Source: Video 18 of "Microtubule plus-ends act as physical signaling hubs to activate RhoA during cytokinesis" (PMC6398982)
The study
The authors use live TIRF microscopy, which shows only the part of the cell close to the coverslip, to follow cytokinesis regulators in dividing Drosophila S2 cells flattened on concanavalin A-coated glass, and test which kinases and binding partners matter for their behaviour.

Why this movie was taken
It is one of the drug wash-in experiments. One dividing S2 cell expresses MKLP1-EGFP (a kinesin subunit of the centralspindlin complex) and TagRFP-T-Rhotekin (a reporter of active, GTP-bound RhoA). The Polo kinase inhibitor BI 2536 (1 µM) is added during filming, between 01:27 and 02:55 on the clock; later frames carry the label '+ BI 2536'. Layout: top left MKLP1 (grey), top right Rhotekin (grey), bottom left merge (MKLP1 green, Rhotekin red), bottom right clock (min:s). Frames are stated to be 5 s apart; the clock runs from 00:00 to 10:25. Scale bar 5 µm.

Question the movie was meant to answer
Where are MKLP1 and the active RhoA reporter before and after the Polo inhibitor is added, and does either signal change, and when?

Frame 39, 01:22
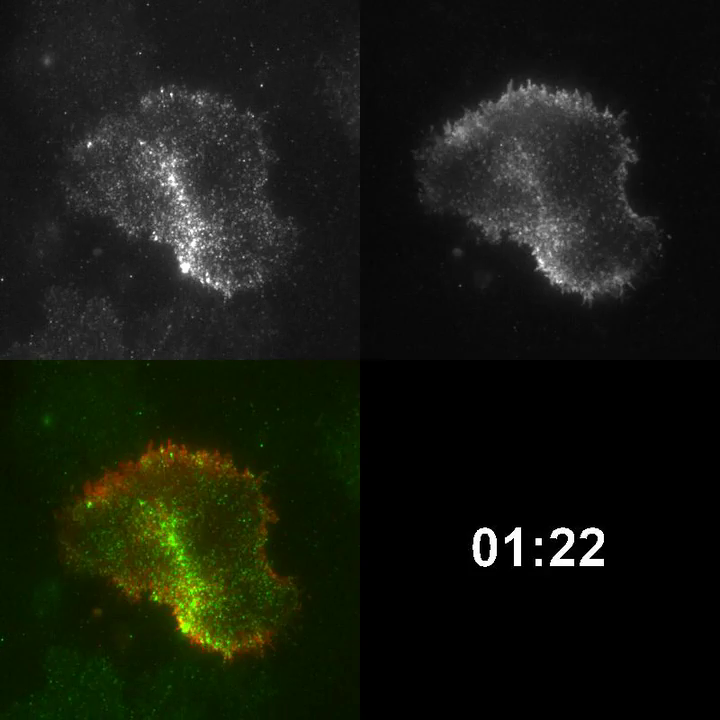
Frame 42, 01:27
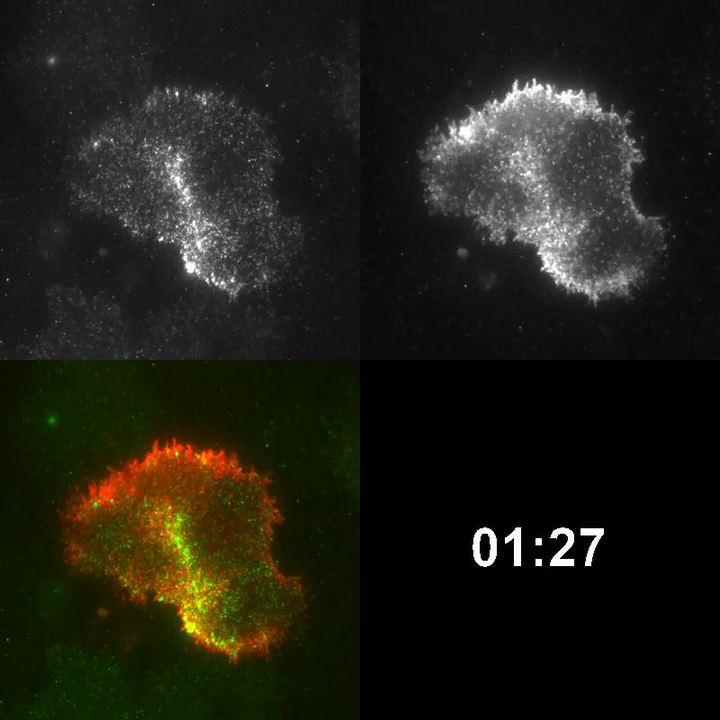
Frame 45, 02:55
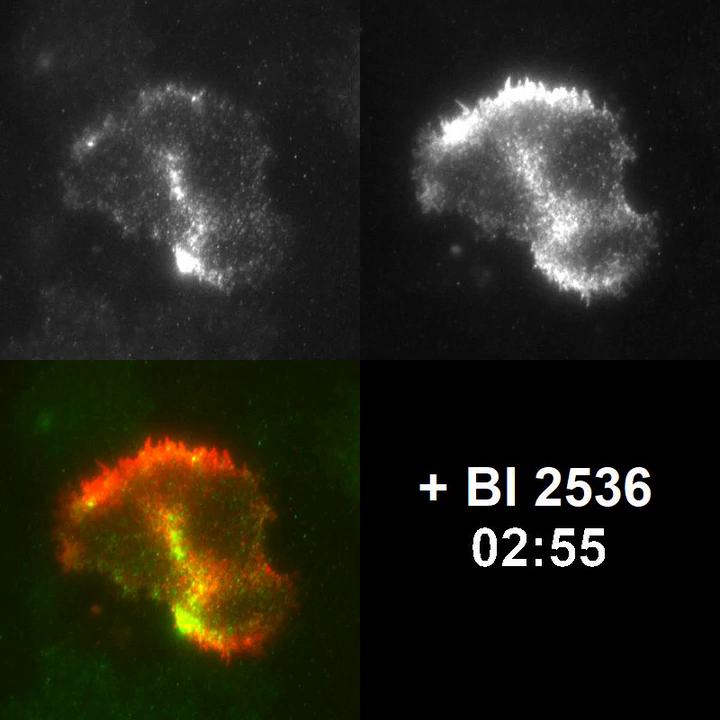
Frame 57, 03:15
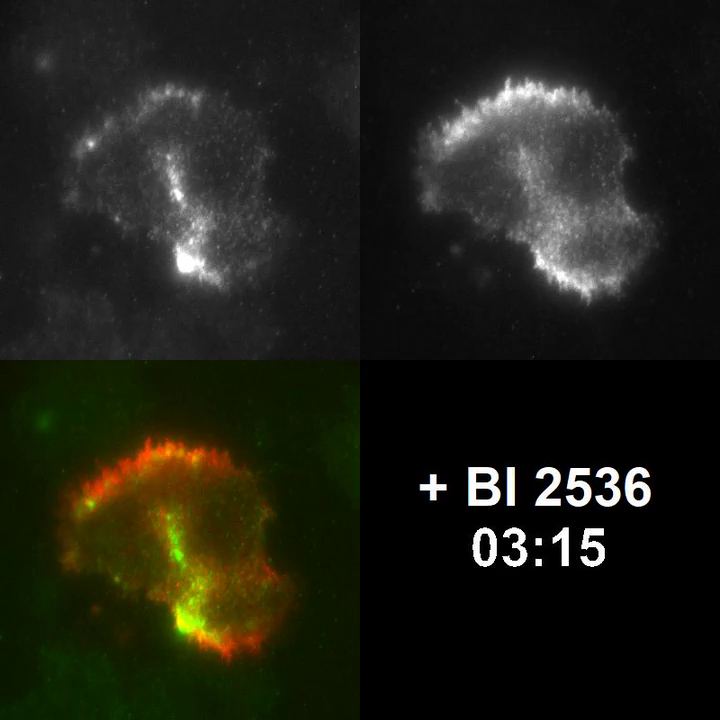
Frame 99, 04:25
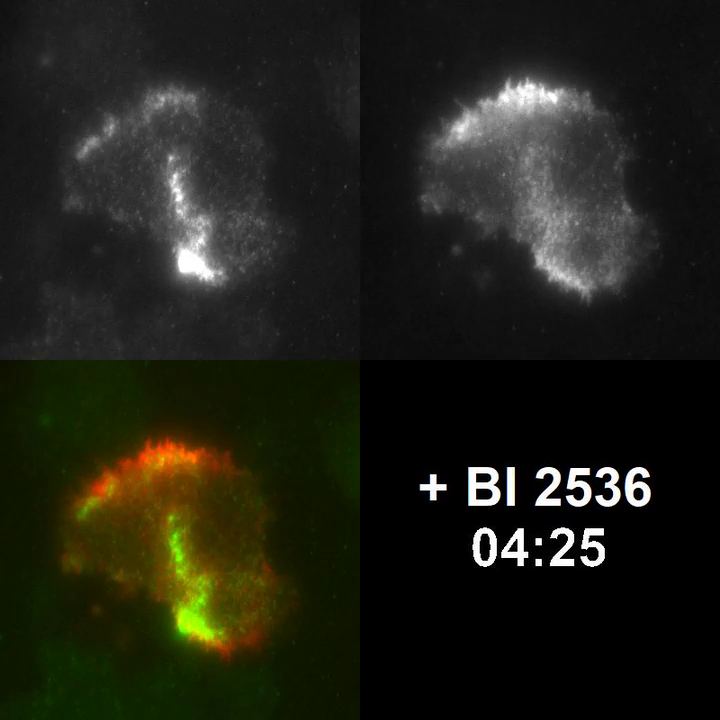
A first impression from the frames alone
The active RhoA zone forks toward the opposite indentation and transiently rings a Rhotekin-poor centre. Seen: at 02:55 the Rhotekin tract splits in the smaller lobe. One arm follows the MKLP1-rich margin and the other crosses toward the opposite indentation. From about 03:15 to 04:10 the arms and the lobe's rim enclose a dark oval, clearest at 03:25-03:55. The oval fills by about 04:40-04:55 and the crossing arm stops being distinct. MKLP1 shows only sparse puncta along the crossing arm. The 02:55 Rhotekin peak, away from the largest MKLP1 mass, lies close to the fork, so a branched zone may explain that offset. Inference: the cell may briefly build a second RhoA path, or an aster or organelle may exclude RhoA or the reporter from the lobe's centre. Filling after the drug would mean RhoA boundaries relax rather than simply fade. The main alternative is that the lobe's centre was lifted out of the evanescent field and later settled.

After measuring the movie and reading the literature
Active RhoA band branches around a dim patch
In one dividing fly cell the band of active RhoA has a real side branch that walls off a dim patch of cell surface; the later "filling" of the patch is mostly its bright borders fading after the Polo inhibitor, and what causes the branch is untested because microtubules were not labelled.

What cannot be tested comes first: this movie has no microtubule or membrane label, and the only other Rhotekin movie with the Polo inhibitor (Video 17) has no clear dim domain. The cause of the branch and the filling therefore remain open.

The split itself is real, in this one cell. Before the drug, Rhotekin where the arm will lie equals ordinary cell floor (1.02-1.04); in the first frames after it, the arm is twice the floor (2.07) and 1.8 times the oval. The profile holds in 4 of 4 adjacent strips and shows in single frames.

Details change. The rim and dim centre were there before the drug; only the arm was added, in an unfilmed 88-second interval. At 02:55 the oval is no darker than two other dim floors. Its absolute signal then stays nearly flat (54.8 to 60.4) while the arm loses 40% and the rim about 60%. The ring goes chiefly because its borders fade, as the paper's loss of Rhotekin after Polo inhibition predicts. A smaller residue is real: relative to other floor the oval rises 2.1-fold, and MKLP1 rises equally. Zone spreading, closer glass contact or blur could do this; sharpness drops after drug addition.

Why branch? Averages show three dim floors divided by a Y. In Video 7, with no drug, a dim domain coincides with a labelled aster and is bounded by band and rim; Figures 2D and 2E look alike, and Video 16 has a similar bounded domain by eye. Video 15 has a side arm, 2.1 times the aster domain. So the arm repeats in 1 of 4 movies, the bounded domain in 2 of 4, and both together in 0 of 4.

The evidence on mechanism is mixed. Rhotekin is anticorrelated with tubulin density in Video 7 (-0.46 to -0.13) but positively correlated in Video 15 (+0.05 to +0.60), whose lower patch also loses its rim. A third aster or satellite array is thus a reasonable inference, about even odds, not a result. An irregular midzone reaching the second indentation is a live rival.

Furrow-protein trails branching around asters are published in multinucleate Dictyostelium. What is left as new is one fly cell with a branched RhoA band, with one partial repeat. Tubulin plus a membrane marker in the same experiment would decide it.

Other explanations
(a) Oval lifted out of the evanescent field, later settling. For: R and M log changes correlate during filling (r=0.81; mean +0.16, +0.14), though smoothing and the tract inflate r; oval/floor rises about 2.1x in both channels. They also correlate as the arm appears (r=0.77), so a contact contribution to the arm is not excluded. Against: oval equals other floors at 02:55; arm/floor doubles in Rhotekin (1.04 -> 2.07) but rises less in MKLP1 (1.60 -> 2.02). About 15% for the arm and oval; about 40% as contributor to filling.
(b) Inward spreading or relaxation of RhoA boundaries. For: arm peak y 216 -> 226-229, rim 282 -> 279. Against: absolute oval signal hardly rises and MKLP1 rises too. About 25% for the filling.
(c) Focus change or haze: sharpness falls at drug addition; can flatten contrast, but a localized arm is hard to make this way. About 30% as contributor to filling.
(d) An irregular midzone or furrow toward the second indentation, without a third array: the arm does end near the right indentation and carries MKLP1. No tubulin, so untested. About 20%.
(e) Organelle or nucleus excluding reporter: the oval is no darker than other floors. About 5%.
(f) MKLP1 bleed-through: the MKLP1 mass stays bright (206-236) while Rhotekin there falls 186 -> 58. About 2%.
(g) Branch made by the drug: untimed here; the Video 15 arm is weakly present before its (different) drug, arm/aster 1.39 at fr 49-64. About 5%.

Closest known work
Nearest: PMC9016623 (opened by keyword). In multinucleate Dictyostelium, cortexillin and myosin II are absent from circular zones around asters and furrows branch round an aster. Same geometry; differs in organism, multinucleate state, markers, no RhoA reporter, no drug. Left as new: a branched active-RhoA band in a fly S2 cell, 1 cell plus a partial repeat.
PMC6398982 (source, opened by keyword): same cells and reporter; band, dim domains and satellite arrays shown, fork not described in passages read.
PMC2680334 (opened by keyword): Plk1 promotes the HsCyk-4-Ect2 complex upstream of RhoA; fits the fading after BI 2536; no branching in the passages read.
PMC7349700 (not opened; abstract): furrows between aster-controlled areas in fused Dictyostelium.
PMC7401816 (not opened; abstract): polar relaxation by dynein-mediated removal of cortical myosin II in C. elegans.

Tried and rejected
Newly formed ring: rejected, rim and dim centre pre-date the drug. Oval darker than other floors: rejected. Filling as a large absolute gain: rejected (about 10%). Arm lacking MKLP1: rejected. Bleed-through as main source: rejected. MKLP1 as a clean contact control: rejected, it is enriched on the arm. A general rule that Rhotekin is low where tubulin is dense: not supported (Video 7 for, Video 15 against). Drug timing of the arm: not testable across the 88 s gap. My first draft said Video 16 lacks a bounded dim domain; averaged maps show one, so this is corrected. Cell-footprint printout in a check was cut off and is not used.

